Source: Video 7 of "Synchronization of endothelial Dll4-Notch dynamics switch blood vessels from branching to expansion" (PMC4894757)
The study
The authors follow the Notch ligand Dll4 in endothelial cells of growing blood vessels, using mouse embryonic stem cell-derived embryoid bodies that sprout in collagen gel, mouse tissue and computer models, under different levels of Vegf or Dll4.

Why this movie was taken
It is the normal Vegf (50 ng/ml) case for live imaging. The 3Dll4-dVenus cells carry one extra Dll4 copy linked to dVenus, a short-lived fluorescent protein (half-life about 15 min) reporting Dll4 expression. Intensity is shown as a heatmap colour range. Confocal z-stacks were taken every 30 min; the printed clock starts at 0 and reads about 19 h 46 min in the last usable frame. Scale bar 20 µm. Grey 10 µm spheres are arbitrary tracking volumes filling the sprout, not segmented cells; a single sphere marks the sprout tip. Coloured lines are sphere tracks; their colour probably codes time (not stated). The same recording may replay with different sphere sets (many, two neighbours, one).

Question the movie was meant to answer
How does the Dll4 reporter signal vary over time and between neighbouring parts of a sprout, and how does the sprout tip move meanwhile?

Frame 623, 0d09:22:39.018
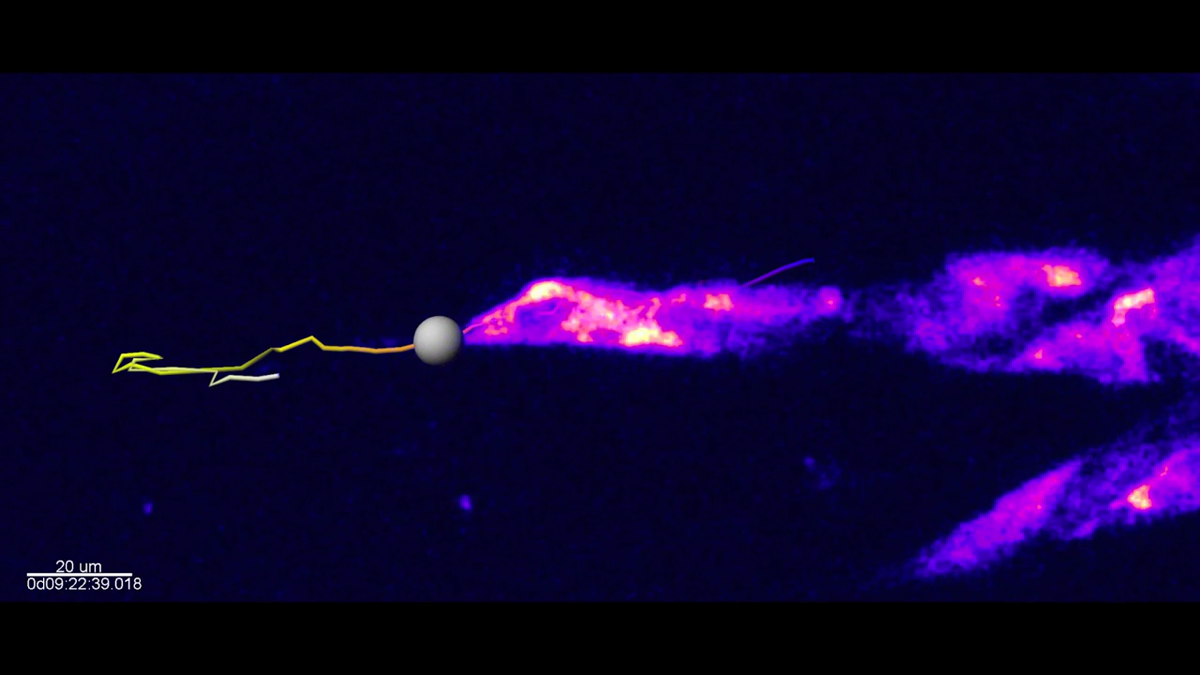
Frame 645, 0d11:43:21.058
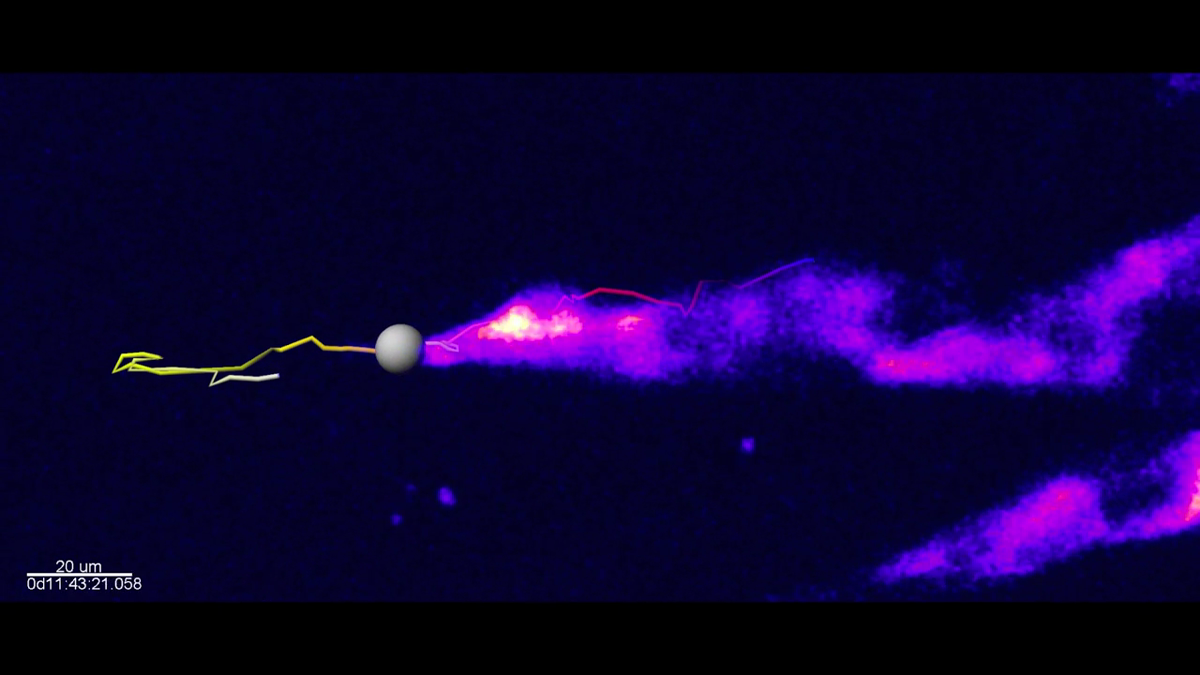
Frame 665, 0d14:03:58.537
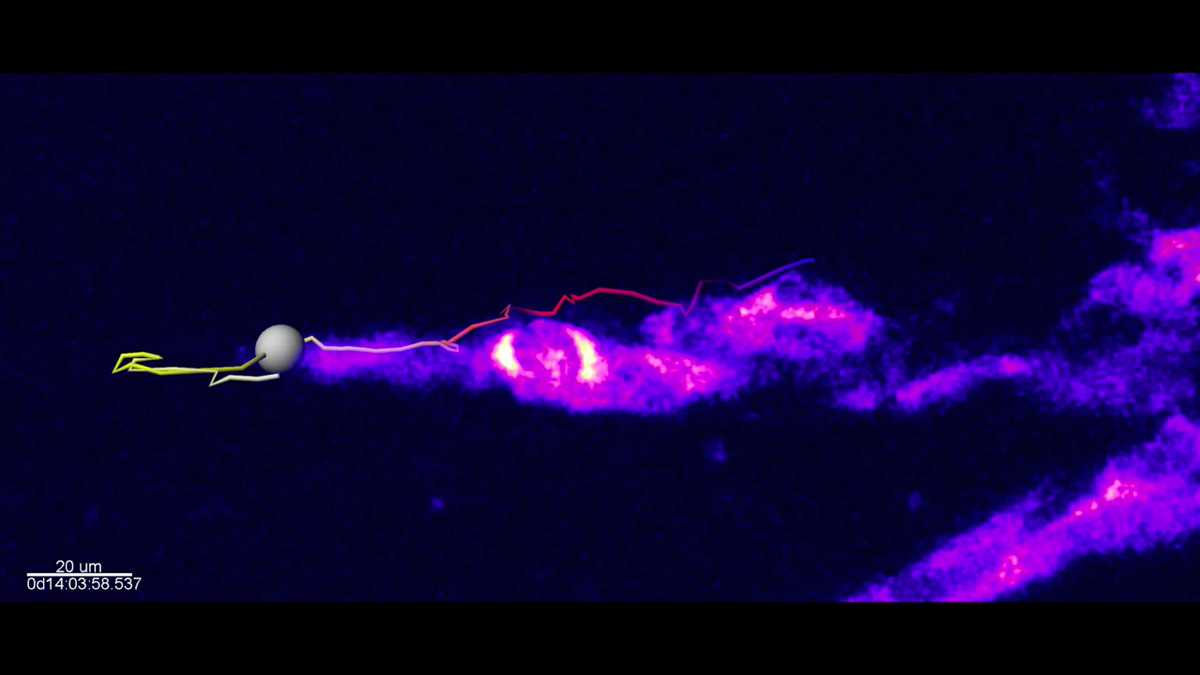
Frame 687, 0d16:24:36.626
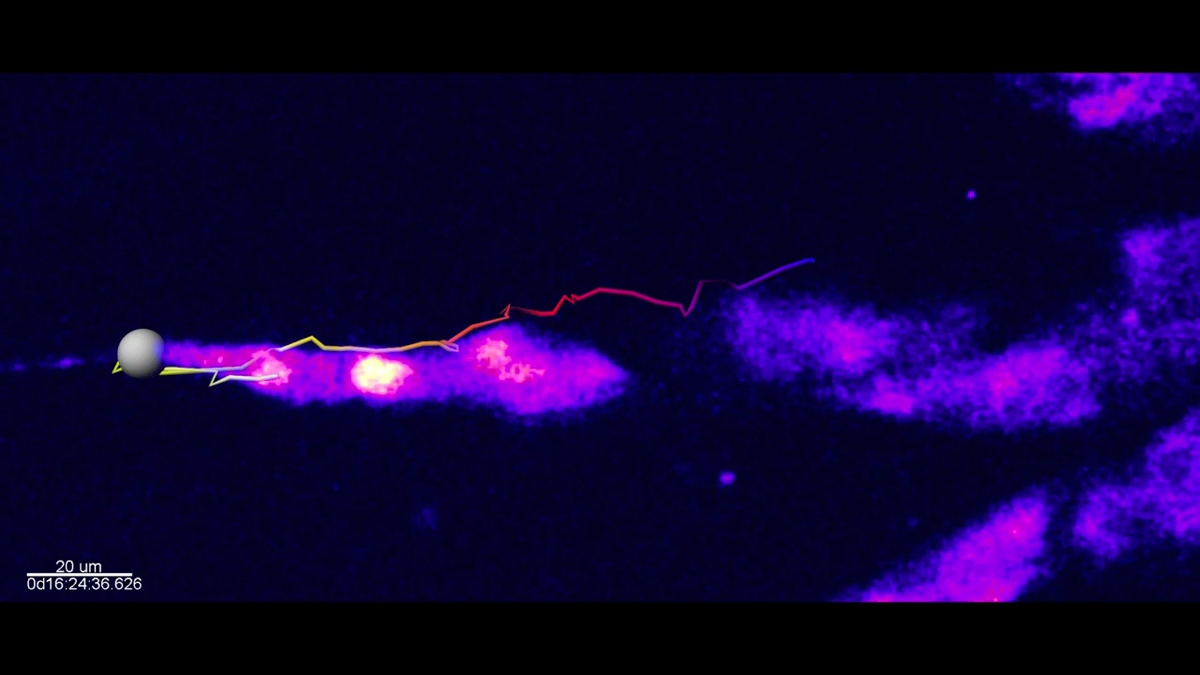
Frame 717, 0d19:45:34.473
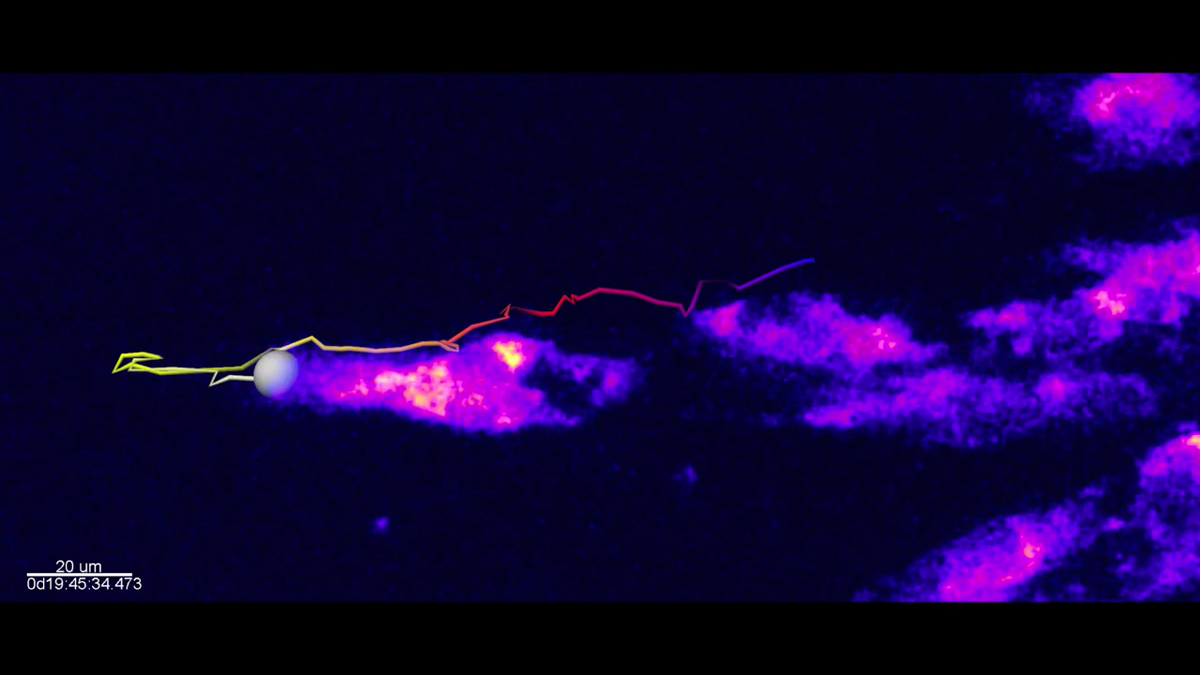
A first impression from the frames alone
The isolated leading mass retracts its front and then sends prongs back toward the shaft, as if reversing polarity. Seen: the gap between the leading mass and the shaft reaches about 35 µm with almost no dVenus signal near 17 h 24 min. The tip then withdraws about 27 µm while the bright patches first move 4 µm or less. Late in the retreat the rear edge forms prongs that extend back toward the shaft, and the gap narrows to about 9-12 µm. Inference: this may not be simple loss of grip at the tip. A leading cell or cell pair that has outrun its followers may re-polarise to re-establish contact, so the separation would trigger the retreat. Simple contraction, a dim bridge that was always present, or shaft cells moving forward could also explain it.

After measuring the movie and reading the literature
Leading cells back up as a gap recloses
In one vessel sprout, and once more in a sister movie, leading cells separated from the rest by a dark gap moved backwards while cells behind moved up and the gap narrowed, but similar gaps in two other sprouts were mostly followed by forward movement, so a gap alone does not explain the retreat.

Untested first: whether the leading cells lost contact, whether they re-polarised, and what caused the retreat. No membrane, junction or polarity marker exists in these movies. The one test of a trigger that could be run came out against a general rule.

Seen in Video 7 (one event): the rear of the leading mass comes forward 13 µm and a gap opens from 7 to about 37 µm between 15.7 and 17.4 h. The tip has already stopped. It slips back 9 µm, creeps forward 6 µm at the widest gap, then withdraws 27 µm. As that lasting withdrawal starts, the shaft edge starts forward. Rear prongs appear from frame 709, the long one only in the last time point. The gap closes by 25 µm, 14 from the shaft side and 11 from the prongs; a drifting speck could change this to about 9 and 16. Because dVenus reports expression, fading and brightening may move edges, and a faint bridge is not excluded.

A second event, in Video 6, speaks partly for the first reader. A detached leader moves back about 17 µm at its front and 11 µm at its rear while a follower comes up; a 30 µm gap closes in about two hours, and the pair then moves outward. The paper's supplement marks both cells and their meeting, but plots only Dll4. The same leader had also shortened earlier with no follower near, so shortening does not need one.

The trigger claim fares worse. In Videos 10 and 11, 2 of 35 time points with a gap are followed by clear retreat within an hour, against 3 of 24 without. Video 7 itself gives 6 of 25 against 1 of 34, all six from the single late episode. These counts are serially dependent and contain segmentation errors. In Video 8 tips retreat without such a gap. In Video 10 the leader only slows as followers arrive.

The source plots the Video 7 retreat at the end of Fig. 4f, while the text describes continuous forward movement. Takubo 2019 already reports that endothelial cells at a tip turn back as a follower approaches, and that branches cut from their base shuttle and grow back inward. What remains is a spontaneous, visible gap with rear prongs, in one sprout. Counting leader direction against follower approach and gap width across many membrane-labelled sprouts would separate approach from separation as the cause.

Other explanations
1. Separation itself triggers reversal (first reader's causal claim), about 12%. Count against: in Videos 10 and 11 together, 2 of 35 time points with a gap of at least 12 µm are followed by more than 5 µm of retreat in the next hour, against 3 of 24 without (Video 10: 0/17 and 0/11; Video 11: 2/18 and 3/13). Count for: within Video 7 it is 6 of 25 against 1 of 34. Those 6 come from one late episode, time points are not independent, and some gap values are wrong (early Video 7 values of 13-18 µm sit where the images show a continuous sprout, probably distance to the neighbouring sprout or sphere cuts; Video 10 frames 322-325 and Video 11 331-334 and 376 merge masses). Also against: the Video 7 tip had stalled when the gap was 7-15 µm and re-advanced at the widest gap.

2. Autonomous shortening cycle unrelated to followers, about 20%. For: rear comes in first, then front, over a still patch; Video 6 frames 14-16. Against: does not account for the rear prongs or the simultaneous closing in two events.

3. A dim bridge persists and the gap is a low-Dll4 stretch, about 13%. For: gap signal 5-10 units above both flanks. Against: blur or scatter would give the same. Not excluded.

4. Drift, under 5%: the speck moved 5 µm opposite to the tip, so it cannot make the retreat.

Video 8 (7Dll4) tips retreat without a gap of this kind, so a gap is not needed for retreat.

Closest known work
PMC6594931 (Takubo 2019, relevant sections opened). Mouse aortic sprouts: cells turn back at the tip ('U-turn'); a U-turn cell slows near the tip and 'starts to move backward concomitantly with the approach of a forward-moving following cell'; attraction estimated at 8-20/30 µm; branches cut from their base shuttle to and fro and mostly grow back inward from the root. Same: backward movement as followers approach, and rearward growth after loss of supply. Different: here the gap is spontaneous and visibly dark (30-37 µm at the start), in embryoid bodies, with reporter edges instead of tracked nuclei, and rear prongs. What is left as new is only that description, in one sprout.
PMC4894757 (source, opened): plots the retreat and shows the Video 6 meeting.
PMC4654812 (tip overtaking models) and PMC2685470 (VE-cadherin in zebrafish): search results only, not opened.

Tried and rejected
Tests the causal claim needs and that cannot be run here: membrane or VE-cadherin label, polarity marker, severing the link. The test that could be run, gap against next-hour tip movement, went against a general trigger in Videos 10 and 11 and for it within Video 7's single episode. Corrected after checking: an earlier draft said the detached leader of Video 6 never rejoins; it does not return to the main sprout, but a follower reaches it. Rejected: repeated frames; drift as cause. Unusable: a first gap script with provisional scale and debris taken for the sphere, replaced by a check with measured bars (3.4 and 3.6 px/µm), which still has the merging errors listed under rivals; its Video 11 sphere values around frames 355-364 disagree with the images, which show a backward dip of about 13 µm at 357 and a forward jump by 361. Front-edge profiles are blocked by sphere and track. The rear-patch centroid is noisy and does not support a rearward body shift (499→447 px, i.e. forward, 687→717).

